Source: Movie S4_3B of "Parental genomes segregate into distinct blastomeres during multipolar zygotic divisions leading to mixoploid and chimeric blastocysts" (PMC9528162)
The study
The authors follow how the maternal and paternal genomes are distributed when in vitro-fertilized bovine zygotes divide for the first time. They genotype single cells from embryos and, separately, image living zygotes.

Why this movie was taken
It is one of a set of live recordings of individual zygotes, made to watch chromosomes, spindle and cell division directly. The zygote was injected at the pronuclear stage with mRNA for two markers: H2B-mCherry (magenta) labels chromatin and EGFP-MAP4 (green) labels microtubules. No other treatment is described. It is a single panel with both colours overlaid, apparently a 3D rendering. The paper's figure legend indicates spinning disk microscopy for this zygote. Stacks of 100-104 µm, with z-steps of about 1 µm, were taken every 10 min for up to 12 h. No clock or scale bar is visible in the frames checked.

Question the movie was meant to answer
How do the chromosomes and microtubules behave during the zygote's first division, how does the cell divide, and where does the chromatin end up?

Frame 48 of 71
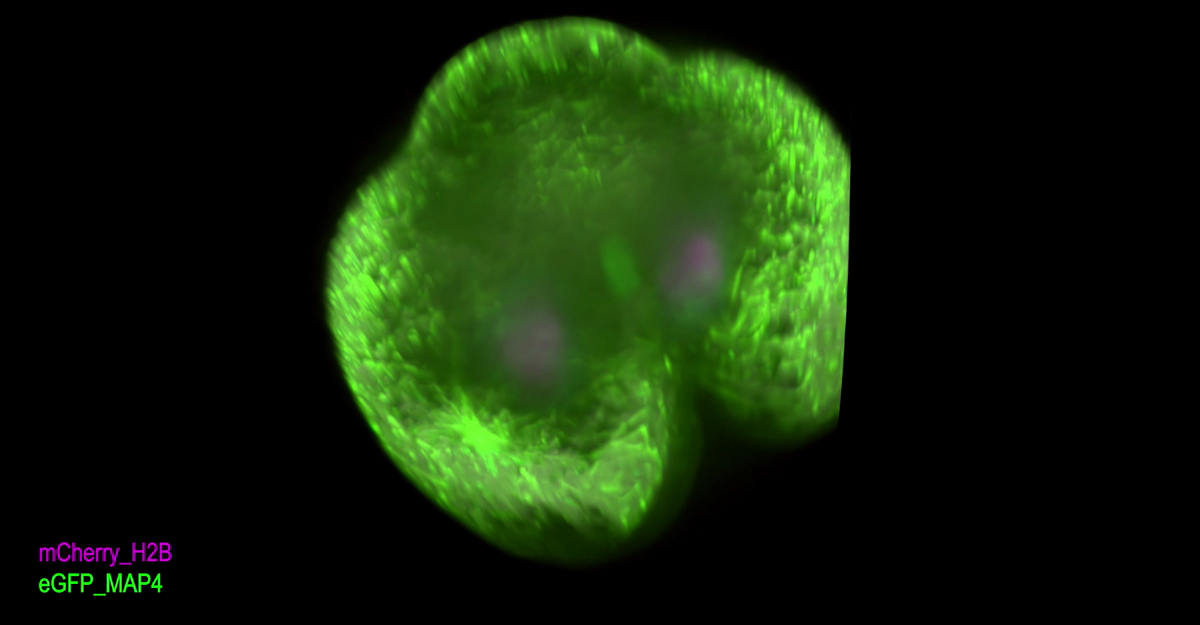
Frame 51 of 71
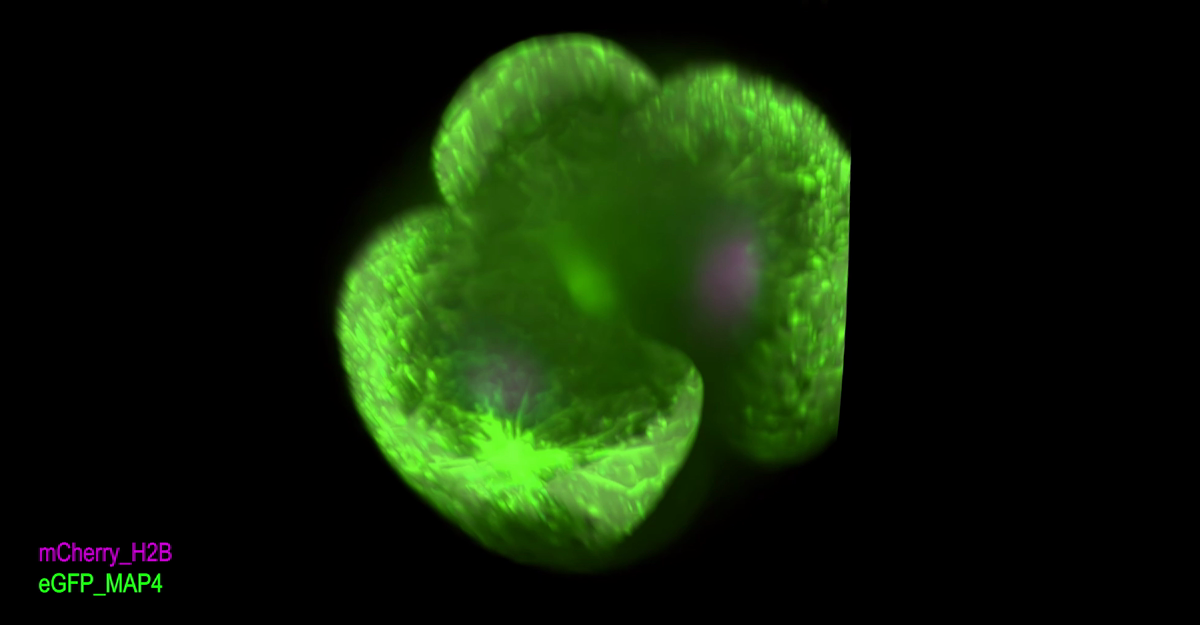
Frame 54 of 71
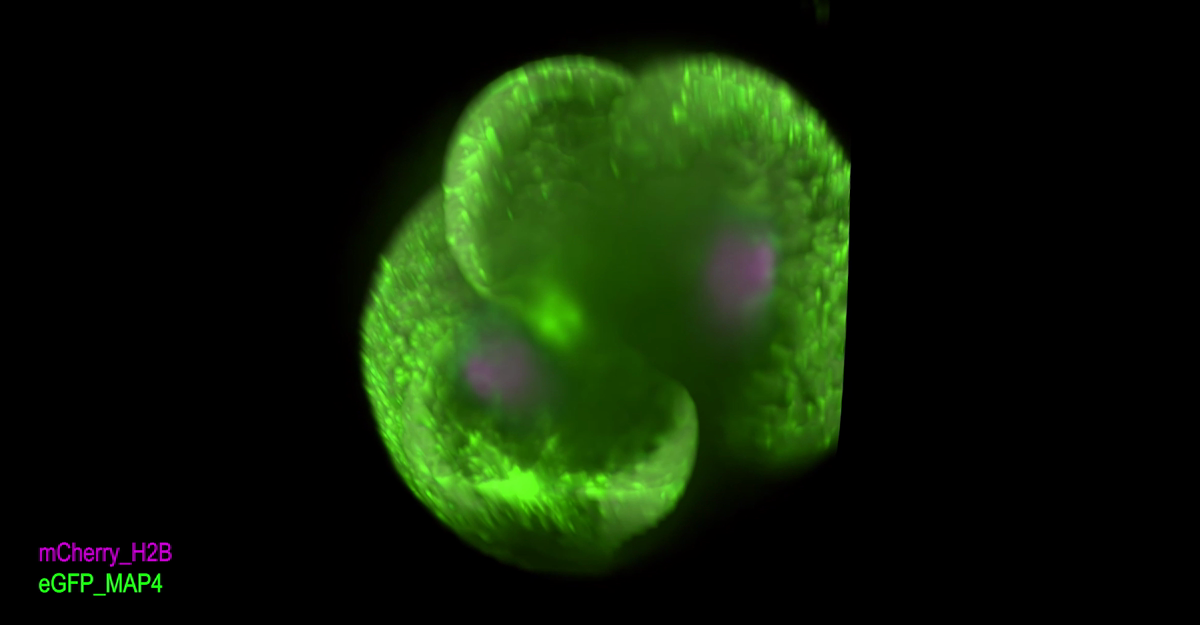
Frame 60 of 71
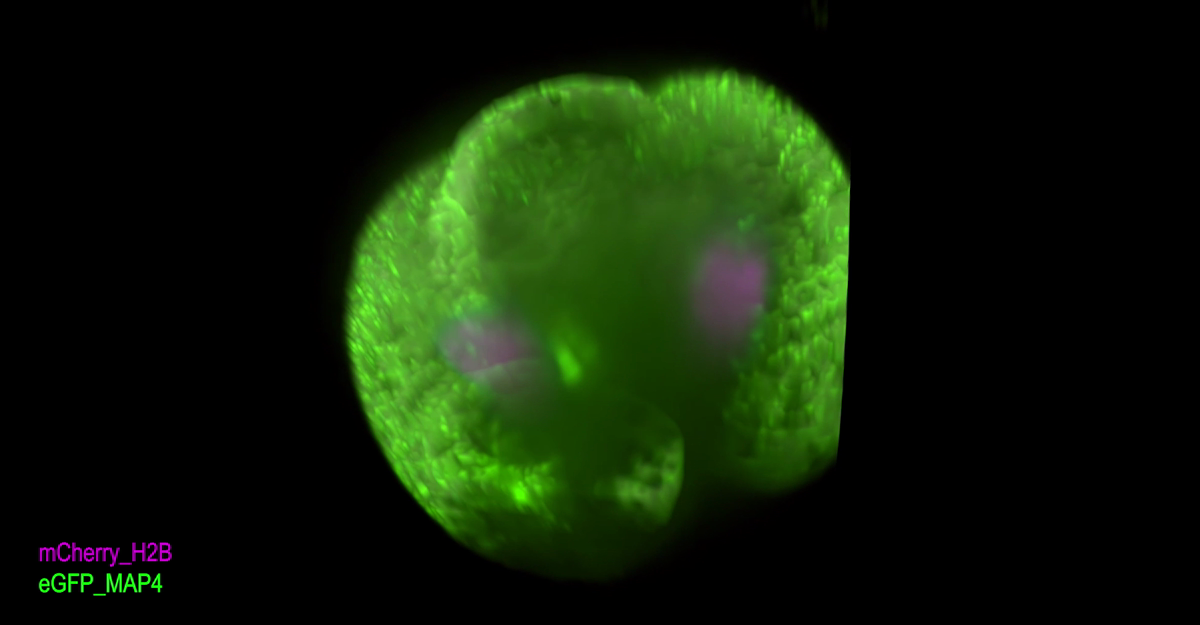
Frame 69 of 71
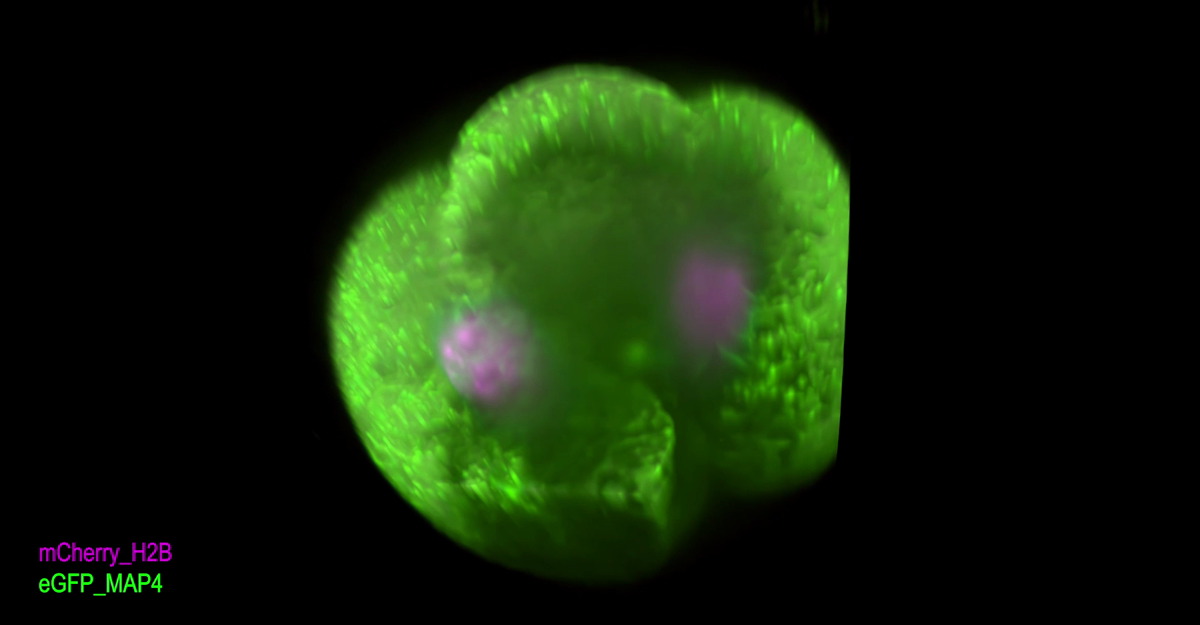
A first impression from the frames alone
A large MAP4 aster near the cortex, away from chromatin, with no visible counterpart in the other daughter. Seen: loose fibres near the cortex (41-43) condense to a focus by 45, form a bright star with long rays by 49-51, weaken at 53-54, show rays again at 55, then fade. The nearby H2B mass stays separate. No equal star appears in the other daughter or the third lobe. Established: telophase centrosomal asters normally sit near their nuclei, and bovine zygotes can have detached centrosomes. Inference: this may be a pole centrosome pulled to the cortex by dynein, an extra centrosome, or an acentrosomal cytaster. Imaging caveat: the focus lies close to what looks like an edge of the rendered volume, so part of its loss and return of rays could come from crossing that edge.

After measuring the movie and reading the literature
Microtubule star beside one nucleus in dividing zygote
As one cow zygote split into three lobes, a single large star of microtubules grew in the outer part of one lobe and looked set apart from the nucleus in a flat view; a loosely held centrosome, already known in cow zygotes, is the likeliest but untested cause.

What could not be tested comes first: there is no depth, no centrosome marker, and the star could not be traced back to a spindle pole. So its existence is seen, its separation from the nucleus is seen only in projection, and its cause is inferred.

After a normal first mitosis, each daughter nucleus usually keeps its centrosome close by. This zygote cleaved into two nucleated lobes and one anuclear lobe. In the outer cytoplasm of one nucleated lobe a large MAP4 star grew. A fibre-convergence detector has its top peak there in 16 of 16 frames from 40 to 55, and is at least 1.5 times the next site in 14; at 49-51 it is 2.0 to 3.7 times. The saturated core peaks at 2810 px in frame 51. The focus is 75-158 px from the nuclear centre in frames 46-62, about 17-36 um on an assumed 120 um cell.

Several results go against a simple detached star. An earlier radial-gradient test did not pick it out. The detector also gave 109 elsewhere at frame 38, and found the site in only 1 of 7 frames tested after 55. Star and nucleus are closest at the peak, when rays reach the nuclear outline. The return of rays at 55 is not clean: rays are long at 53, and the abrupt loss at 56 comes with a dimmer image and a cut-like face. The missing partner is weak evidence, because the other lobe is cropped and the normal control shows a clear focus in only 1 of 2 daughters.

In that control the focus lies on its nucleus (a search that favours short distances). Of 4 other movies opened, 1 (3C) has an aster far from its main chromatin, at about two distinct time points. 3D and 3E show related displaced signals but not the same thing.

A loosely held or dissociated centrosome is the most likely cause, at about 0.6. Schneider and colleagues reported loosely connected centrosomes in bovine zygotes, completely dissociated in 3 of 21. The source paper suggests that wandering centrosomes may produce anuclear blastomeres but does not show this star, and Fig. 3B skips its frames. An ordinary aster seen obliquely or cropped is the main rival, at about 0.25. Dynein pulling is untested.

This is one new example of a known kind, from one zygote. The deposited raw stack could give the true distance and show whether the other nucleus has its own aster.

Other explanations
1. Ordinary telophase aster that only looks detached or unmatched because of viewing and cropping, about 0.25. For: single projection; rays touch the nuclear outline at 49-51; other daughter cut by a straight edge; star beside a smooth cut-like face; core falls from 992 to 78 px in one frame; the normal control 3A also shows a clear focus in only 1 of 2 daughters. Against: in 3A the focus lies on the nucleus (4-27 px from its centre, 6 of 6 sampled frames), though that search was limited to a window around the nucleus and so favours short distances.
2. Extra centrosome, about 0.07. For: three-way division. Against: paper scores two pronuclei and one biparental spindle; no third strong aster.
3. Acentrosomal cytaster, about 0.08. For: short MAP4 fibres appear all over the cortex at 41-46, with a weak tuft above. Against: one large focus rather than many small ones.
4. Noise or repeated frames: not supported; consecutive images differ throughout and the star moves over many frames.

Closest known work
Nearest, PMC8563290 (opened, passages only): bovine zygotes, MAP4 and H2B markers; centrosomes loosely connected to dual spindles; 3 of 21 live zygotes with completely dissociated centrosomes, lost to the cytosol beyond about 5 um; multiple furrows in one distant-spindle zygote. Same: detached centrosomes with microtubules in this cell type. Left as new: only a single example (1 zygote) of a large star at telophase in one daughter of a three-lobed cleavage, of unproven centrosomal origin; the passages read concern mainly NEBD to metaphase.
PMC9528162 (source, opened): proposes wandering centrosomes, does not show them.
PMC10177215 (abstract only): sperm proximal centriole disappears by the end of first cleavage in cattle.
PMC11199590, PMC5575028 (abstract openings only): human first-mitosis spindle shape; tripolar mitosis.

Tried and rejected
Brightest-spot tracking jumped to the cell rim; replaced by hand-seeded local search. Radial-gradient test did not favour the star; the convergence detector was built afterwards, so it is a second attempt, not a pre-set test. Tracing to a pole before frame 39 failed. In 3C, the spot measured at frames 46-52 may be a bright speck rather than the aster, so only 54-64 are used; unidentified magenta specks lie closer to it than the measured chromatin and were not included in the distance. 3D was dropped as a repeat because its green mass belongs to a spindle that never entered anaphase.

